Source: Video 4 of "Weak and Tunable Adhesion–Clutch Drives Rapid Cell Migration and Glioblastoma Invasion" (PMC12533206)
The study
The authors use mouse bone marrow-derived dendritic cells, and human glioblastoma cells, to study how migrating cells exert force on their surroundings, and test the roles of the linker molecule shootin1b and the adhesion molecule L1.

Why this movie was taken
It is a traction force microscopy comparison of two dendritic cells. Top row: control cell expressing EGFP. Bottom row: cell expressing EGFP-shootin1-DN, a dominant-negative mutant that disrupts binding between endogenous shootin1 and L1. Cells sit on a soft, laminin-coated polyacrylamide gel (about 266 Pa) containing 200-nm fluorescent beads, covered with collagen gel plus Matrigel and 200 ng/mL of the chemoattractant CCL19. Left: transmitted light (DIC), EGFP cell in blue, and beads. Right: beads, with the cell boundary dashed. By the convention of a related figure, green is a bead's original position and red its displaced position; overlap looks yellow. Bead displacement reports gel deformation by force. Confocal images, stated interval 3 s; total duration not stated for this movie. No clock or scale bar is visible in the supplied frames.

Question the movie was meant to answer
Does expressing shootin1-DN change the gel deformation under a dendritic cell, and if so, how and where?

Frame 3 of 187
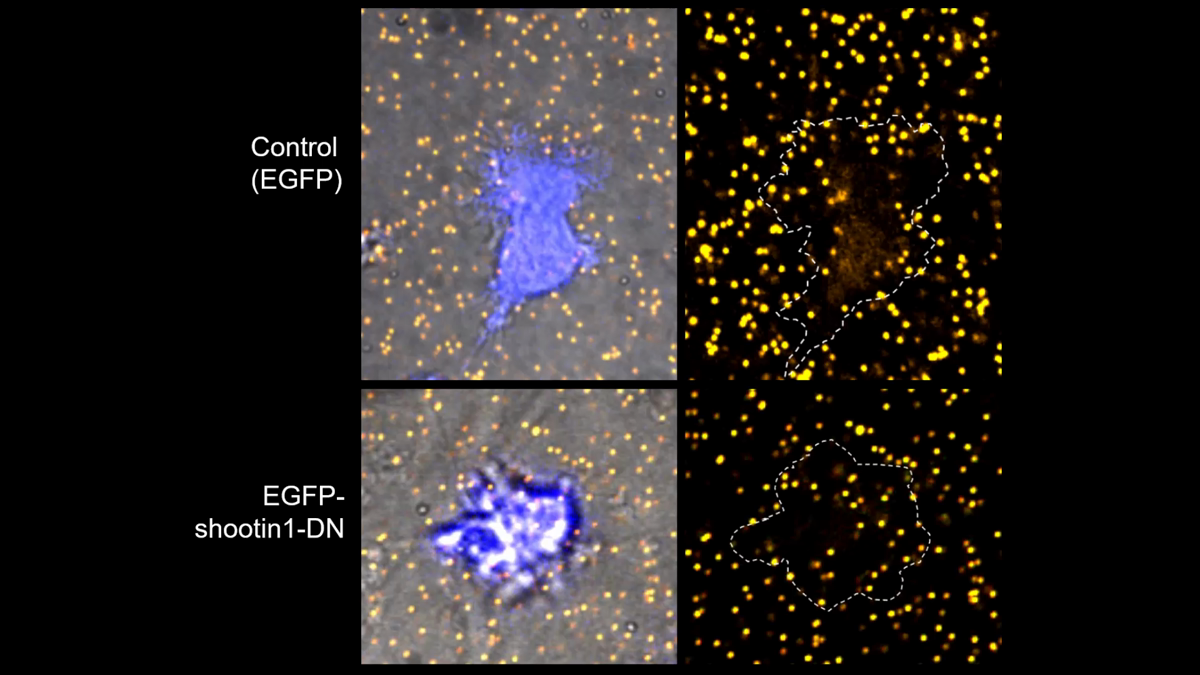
Each dendritic cell is held between a soft laminin-coated gel and an overlying collagen-Matrigel matrix, where CCL19 acts through its receptor CCR7 to promote migration. In migrating neurons, actin assembles at the leading edge and flows rearward, and shootin1b acts as a clutch, coupling that flow through L1 to the substrate so that the cell pulls the substrate backward and itself forward (PMC7490296). In growth cones, a shootin1a fragment that binds L1 but not the actin linker cortactin acts as a dominant negative (PMC6080949). Shootin1-DN should likewise make the clutch slip; the experiment asks whether less force then reaches the gel.

The control cell is spread and apparently polarized, with a broad end fringed by fine protrusions and a body tapering to a thin tail, probably its rear, though one frame cannot show direction of travel. The shootin1-DN cell is more compact, lobed and strongly refractile, so probably thicker and less flattened, but one cell cannot tie that shape to the mutant.

Beads under both cells overlap their original positions almost everywhere, but this cannot be read as low traction. In the control panel the original-position signal carries the same cell-shaped haze as the current one, so that reference was probably taken with the attached cell in just this pose. Whatever force a cell already exerts is then set to zero here, and the beads will report only changes from this moment.

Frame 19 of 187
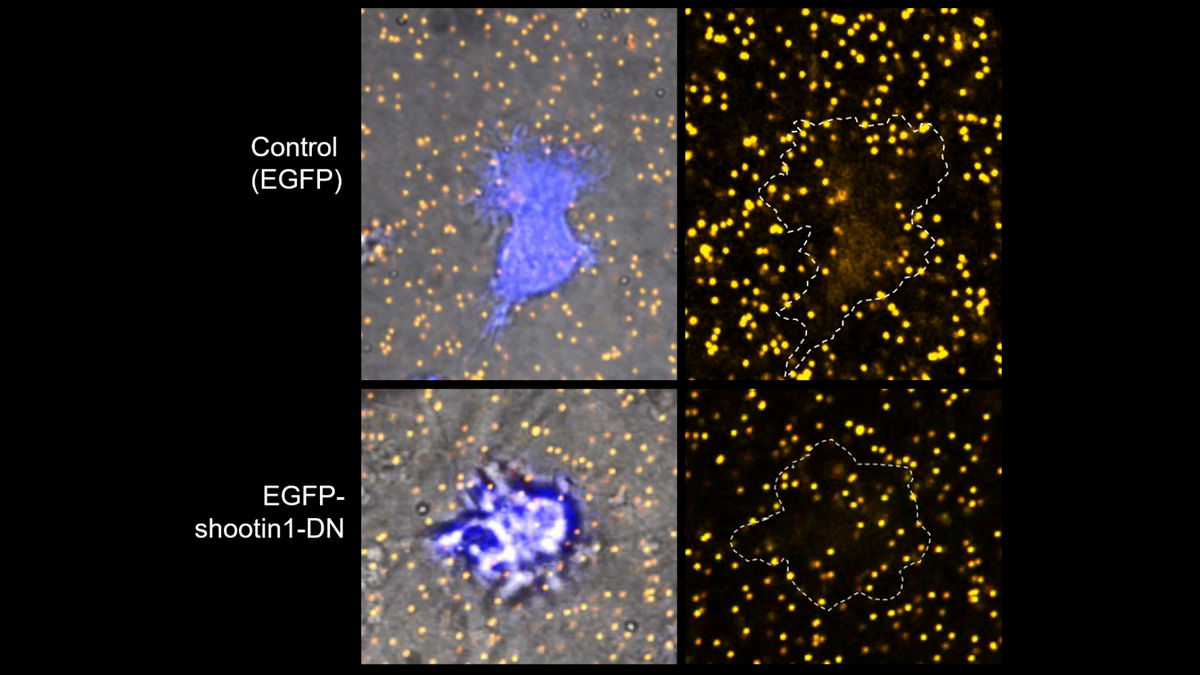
Both cells are remodelling their edges, but neither has moved its body or visibly raised its traction. The control cell's thin tail has partly withdrawn or thinned and now ends in short, splayed strands, while the broad fringed end holds its position. That fits release of rear adhesions, probably helped by actomyosin contraction, although the tip could also have left the focal plane. The shootin1-DN cell stays compact and changes the outline of its small lobes and peripheral projections, so its surface remains active despite the mutant.

These changes appear only late in the interval. Before that, both cells look completely still, even at their fine edges, so the movie probably opens on a held image and frame count may overstate elapsed time.

Under both cells, beads still largely overlap their original positions. The general haze in both bead panels is a display change, not gel deformation. The clutch comparison therefore remains open.

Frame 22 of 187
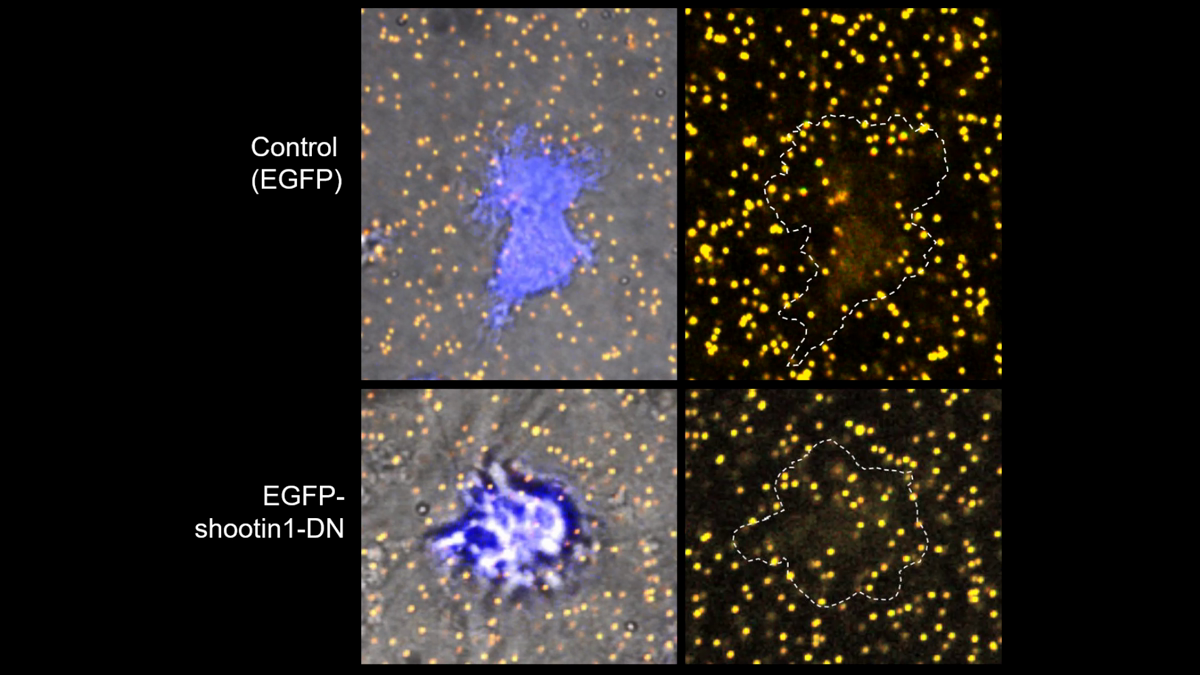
The control cell is probably pulling slightly harder on the soft gel beneath its broad, fringed end. A few beads just inside that margin now separate slightly from their starting positions, while most beads elsewhere still overlap. The split is too small for me to read a direction of pull, and it needs to persist before it counts as traction. Because the starting positions were probably recorded with the cell already attached, this would be a rise in force rather than its onset. Its place fits force passing from actin flow through the shootin1b-L1 clutch to laminin, though integrins or actomyosin contraction could contribute. At the same end, the fringe rearranges and one protrusion reaches forward, while the tail outline shortens slightly, supporting continued rear withdrawal.

The shootin1-DN cell reshuffles its surface lobes without shifting its body, and its beads show no comparable new splitting. Its surface is therefore active without visibly changing the load on the gel, as a slipping clutch would predict, but the evidence is still thin.

The change arrives in a single step after identical frames, so it may represent only one acquisition interval, nominally 3 s.

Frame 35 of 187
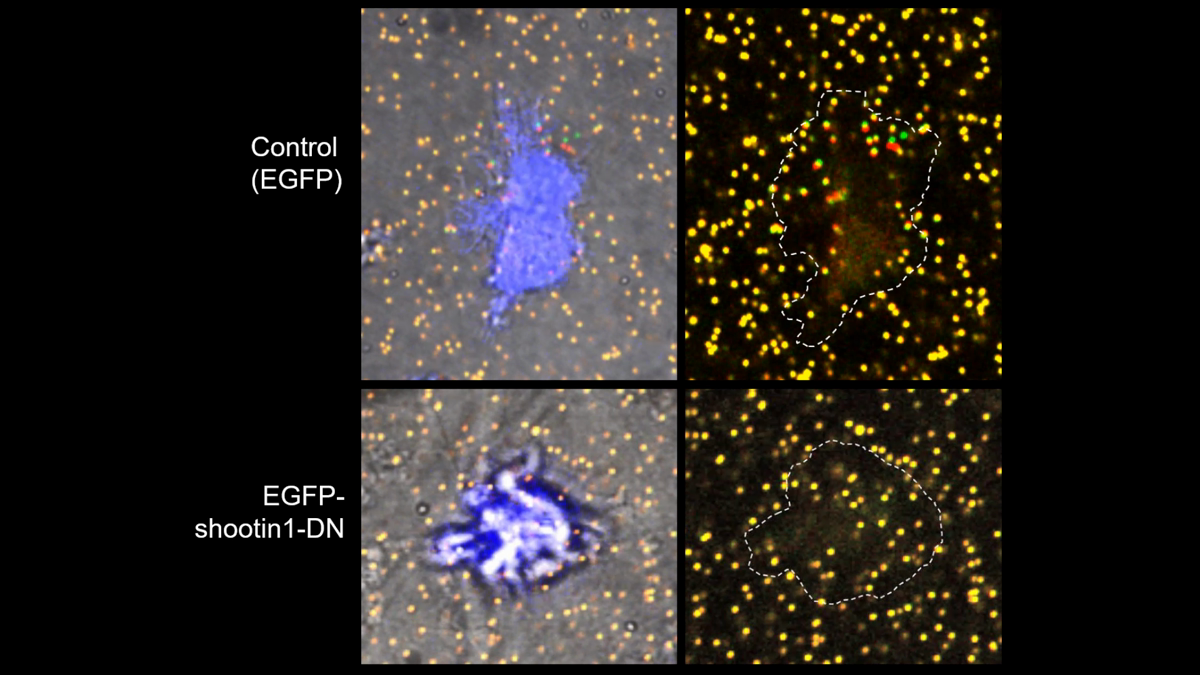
The control cell is now clearly pulling harder on the gel than at the start. Bead splitting persists and grows beneath its front, first near one shoulder and then at more sites across the front. The clearest displaced beads lie inward and toward the rear of their starting positions, so the added force points into the cell, as expected if actin flow grips laminin through the shootin1b-L1 clutch. Beads away from the cell stay overlapped, which rules out gel drift.

Meanwhile, the cell advances a narrow, fringed protrusion and extends strands from one flank, while the strongly loaded shoulder withdraws its fringe. Actomyosin contraction pulling on adhesions that still hold could therefore add to this inward pull, and beads alone cannot separate it from clutch-coupled flow.

The shootin1-DN cell keeps reshaping its lobes and raises a curled one, yet its beads remain almost fully overlapped. Motile activity without a comparable change in gel deformation fits a slipping clutch, although its thicker shape might also mean weaker contact with the gel, and a steady pull present from the start would not show.

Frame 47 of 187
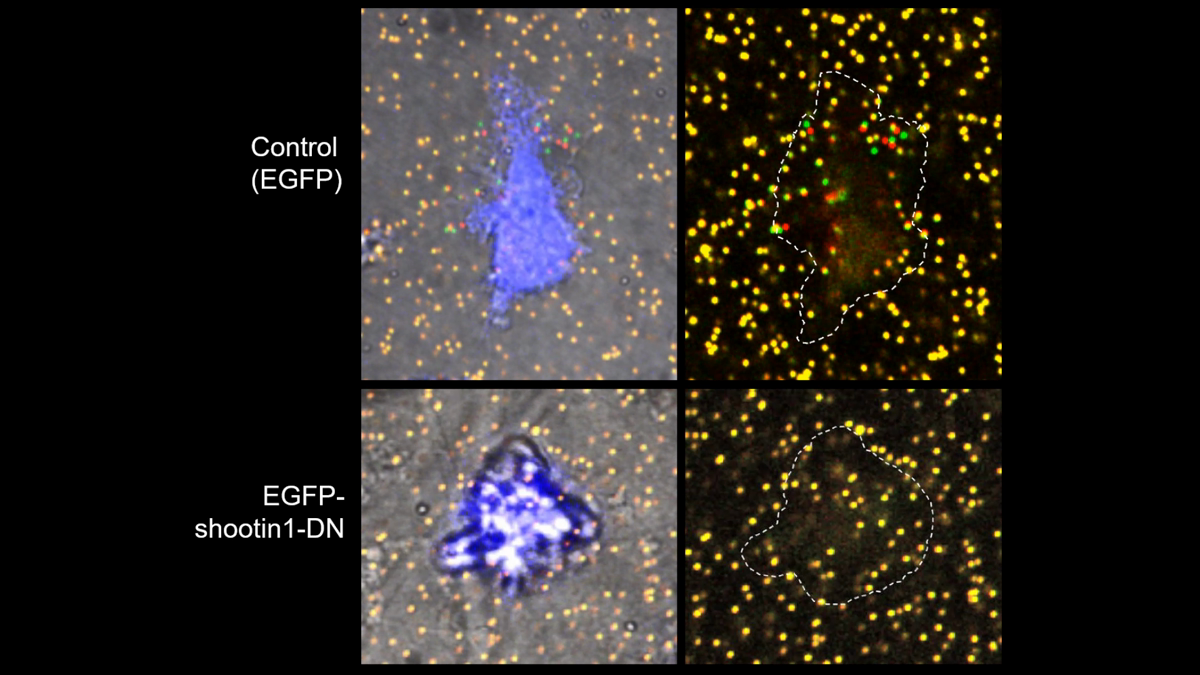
The control cell now pulls on the gel from several sides, with force converging on its body. Beads at the front shoulder remain displaced inward, others split beneath the opposite side of the front, and late in the interval a bead beside the flank protrusions is drawn sharply toward the cell as those strands shorten. Clutch-coupled actin flow in several protrusions could produce this pattern, as could actomyosin shortening protrusions that still grip laminin, with integrins possibly contributing.

As its shoulder narrows, the cell pushes a slender, fringed protrusion forward, while the rear body barely moves and the gel under the tail stays close to its starting state. Traction at the front is thus building before substantial body advance.

The shootin1-DN cell merges its curled lobe into a rounded, rimmed bulge and shortens a side projection, yet its beads remain overlapped. Its continued shape changes argue against simple inactivity, though weak contact with the gel remains possible.

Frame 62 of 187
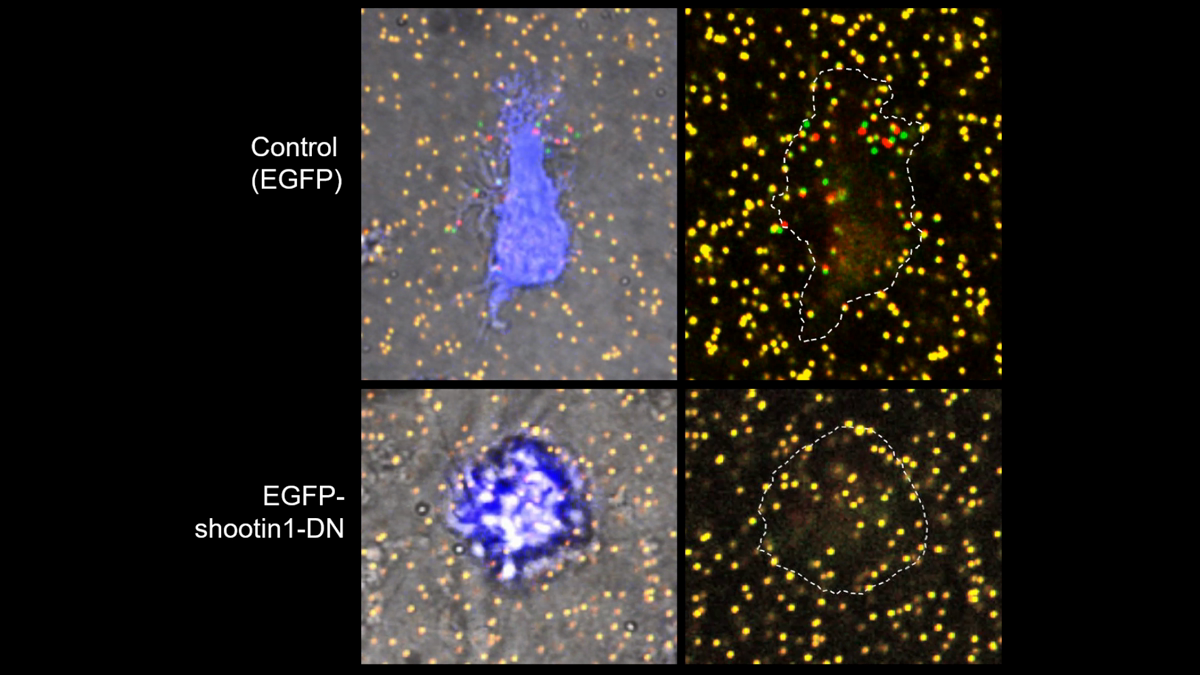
The control cell keeps the gel under load while drawing its flanks in, so its body becomes a narrower column behind the fringed front. Thin strands now span the vacated margins, probably retraction fibres still held by adhesions, though some may be new protrusions. Beads at the front shoulder stay displaced inward, and the split beneath the opposite side of the front widens. The flank bead pulled in earlier eases and is then drawn in again, so it stays displaced. Grip therefore outlasts withdrawal of the broad flank, as expected if L1 or integrin attachments keep transmitting actin-flow or actomyosin force. The front fringe fans out, but the rear and tail barely advance.

The shootin1-DN cell withdraws its side projection early, then absorbs its bulge into a nearly round, finely lobed outline. As its lower margin draws in, its centre shifts forward by roughly a tenth of a cell diameter, partly through the change of shape. Its beads stay overlapped throughout. Cortical contraction without secure coupling could explain this, perhaps with the overlying matrix giving some hold, but rounding may itself reduce gel contact, so low traction does not isolate clutch loss.

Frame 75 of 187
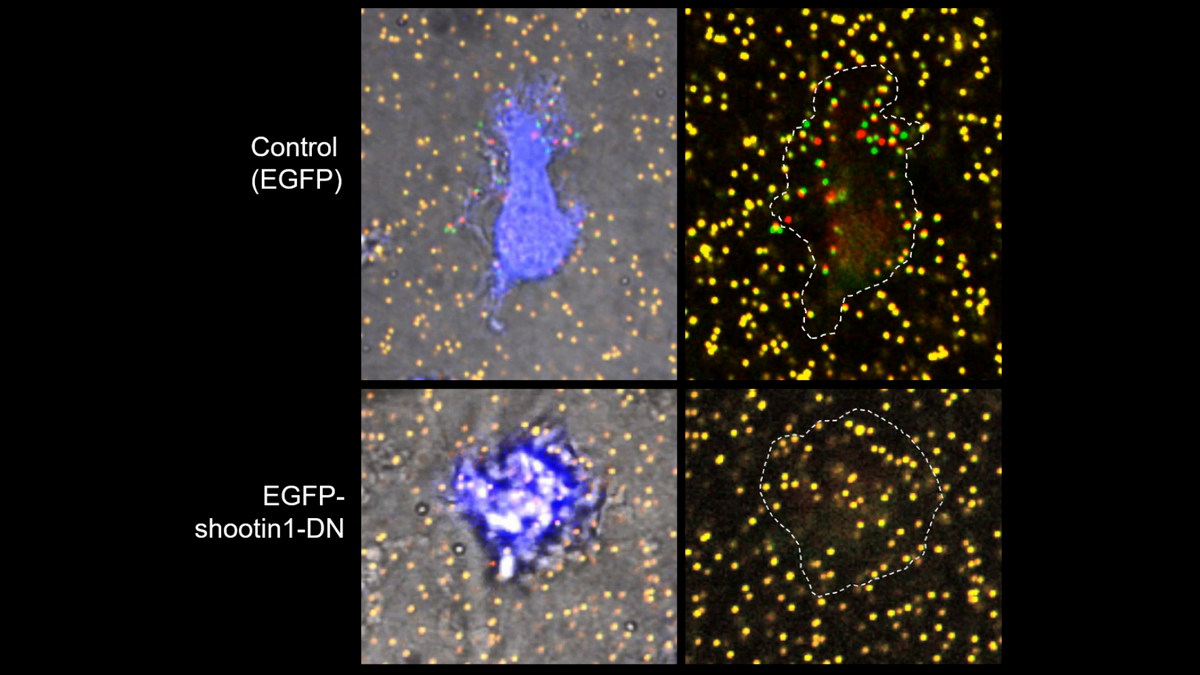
The control cell sustains its pull and extends it forward: as cytoplasm fills the neck and the front fringe widens, beads nearer the leading tip begin to split slightly, while those at the front shoulders stay displaced inward. The flank bead is drawn further from its starting position. Its neighbouring strands thin and draw together, which suggests that surviving attachments still carry load, through L1 or integrins. A blunt bulge forms on the opposite side of the rear body, and the tail narrows and loses EGFP-filled volume. Contraction probably pushes cytoplasm out of the rear, though net body advance remains small.

The shootin1-DN cell loses its rounded outline, first raising a corner at its upper margin and then extending thin, folded sheets along one side as the opposite lower margin draws in. Its beads remain overlapped, so low traction is not confined to its rounded phase. That favours poor coupling, but these sheets may be ruffling into the matrix above rather than gripping the gel.

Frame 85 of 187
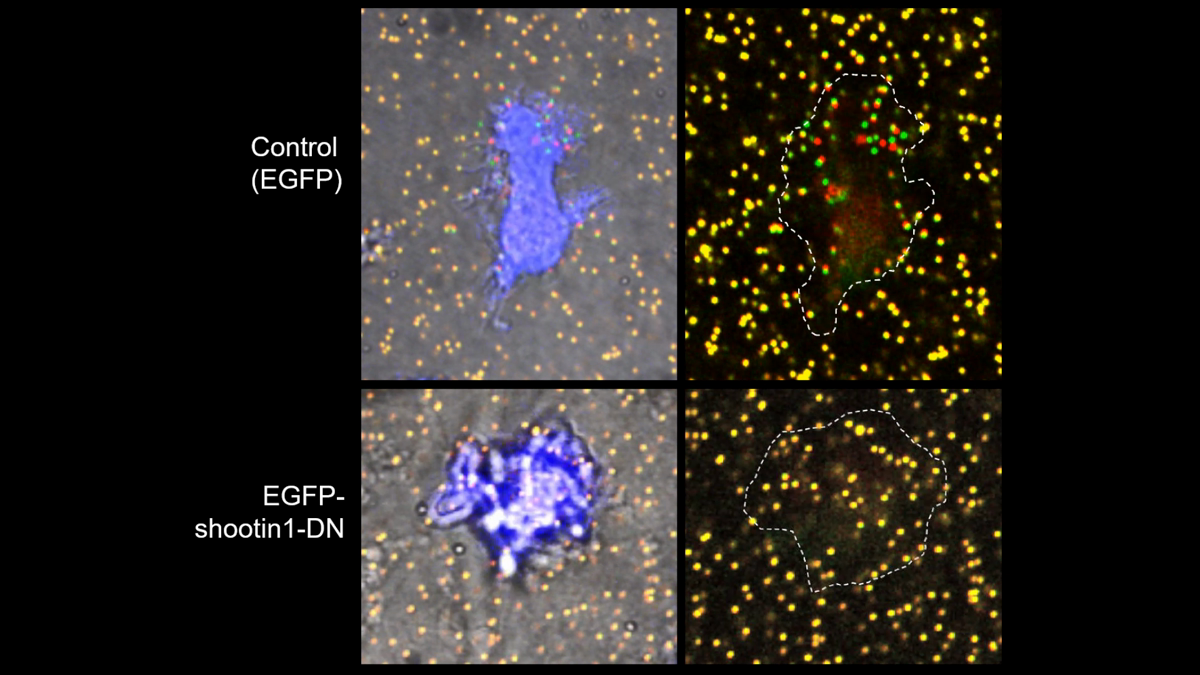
The control cell lets go of one flank while keeping its grip at the front. The flank bead that had been pulled inward slides back over several frames to almost overlap its original position, as the strands beside it draw in. This recoil shows that the gel is elastic and that the earlier displacement needed sustained pull. The local attachment probably detached, or its coupling to actin slipped. Beads at the front shoulders stay displaced inward, and a cluster beneath the neck, just ahead of the rear body, remains split, so release is local. Cytoplasm rounds out the front as its fringe pulls back slightly. On the opposite flank, the blunt bulge grows into a branched protrusion that barely loads the gel, so protruding and gripping can be separate steps. The rear body narrows and edges forward.

The shootin1-DN cell extends folded sheets that curl into a looped side projection, yet beads beneath and around it stay overlapped. It can extend substantially without measurable traction, consistent with lost clutch coupling, though the projection may lie above the gel.

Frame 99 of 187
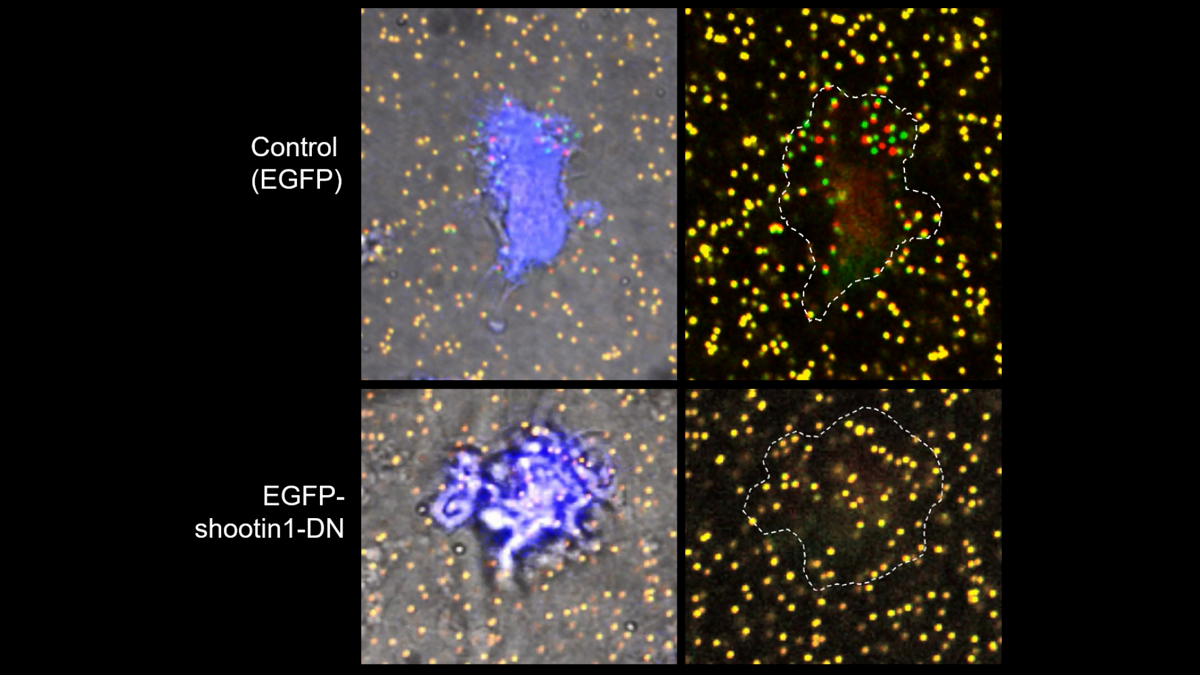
The control cell now draws its body forward toward an anchored front. Cytoplasm fills the neck, turning the dumbbell shape into a thick column, while the swollen rear narrows and the tail thins to a strand ending in a small EGFP-containing tip. Actomyosin contraction at the rear probably drives this flow. The leading fringe pulls back slightly and spreads sideways, so the body is catching up rather than the front advancing. Beads beneath both front shoulders stay displaced inward, marking the grip that probably holds the front in place, while the neck cluster partly relaxes as cytoplasm moves in. The branched side protrusion rounds into a paddle, then shrinks to a knob. It never strongly loaded the gel, which suggests that weakly anchored protrusions are readily withdrawn.

The shootin1-DN cell coils its side projection into a tighter loop and fans ruffled folds from the opposite margin, but its body stays in place and its beads remain overlapped. Activity without grip or net movement still fits clutch slippage, with poor gel contact unresolved.

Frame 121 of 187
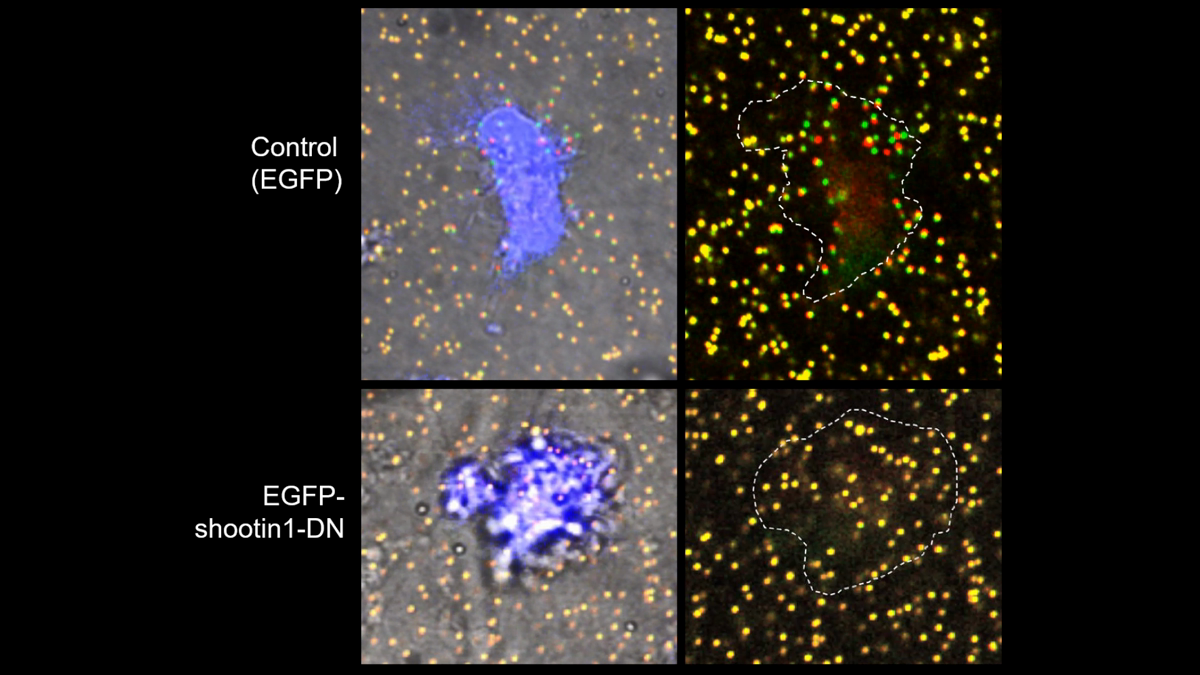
The control cell is turning its exploration sideways: it sends a thin, fringed sheet out from one front corner while the EGFP-filled body draws in behind it, with a smooth, rounded front. Actin assembly probably drives this sheet, with little cytoplasm entering yet. Beads under it still overlap, so it has not visibly gripped the gel, whereas beads beneath the older front shoulders stay displaced inward. Older attachments therefore still bear most of the load. The unloaded side knob is almost completely absorbed and the rear shortens, but the small EGFP-containing tail tip stays put as its connecting strand fades. It may be adhering or already severed; nearby beads show little pull.

The shootin1-DN cell collapses its looped projection into a compact, lobed knob but keeps the narrow projection at its lower margin, again without bead splitting or clear body movement. Retraction without traction fits weak coupling, though the projection may have been clear of the gel.

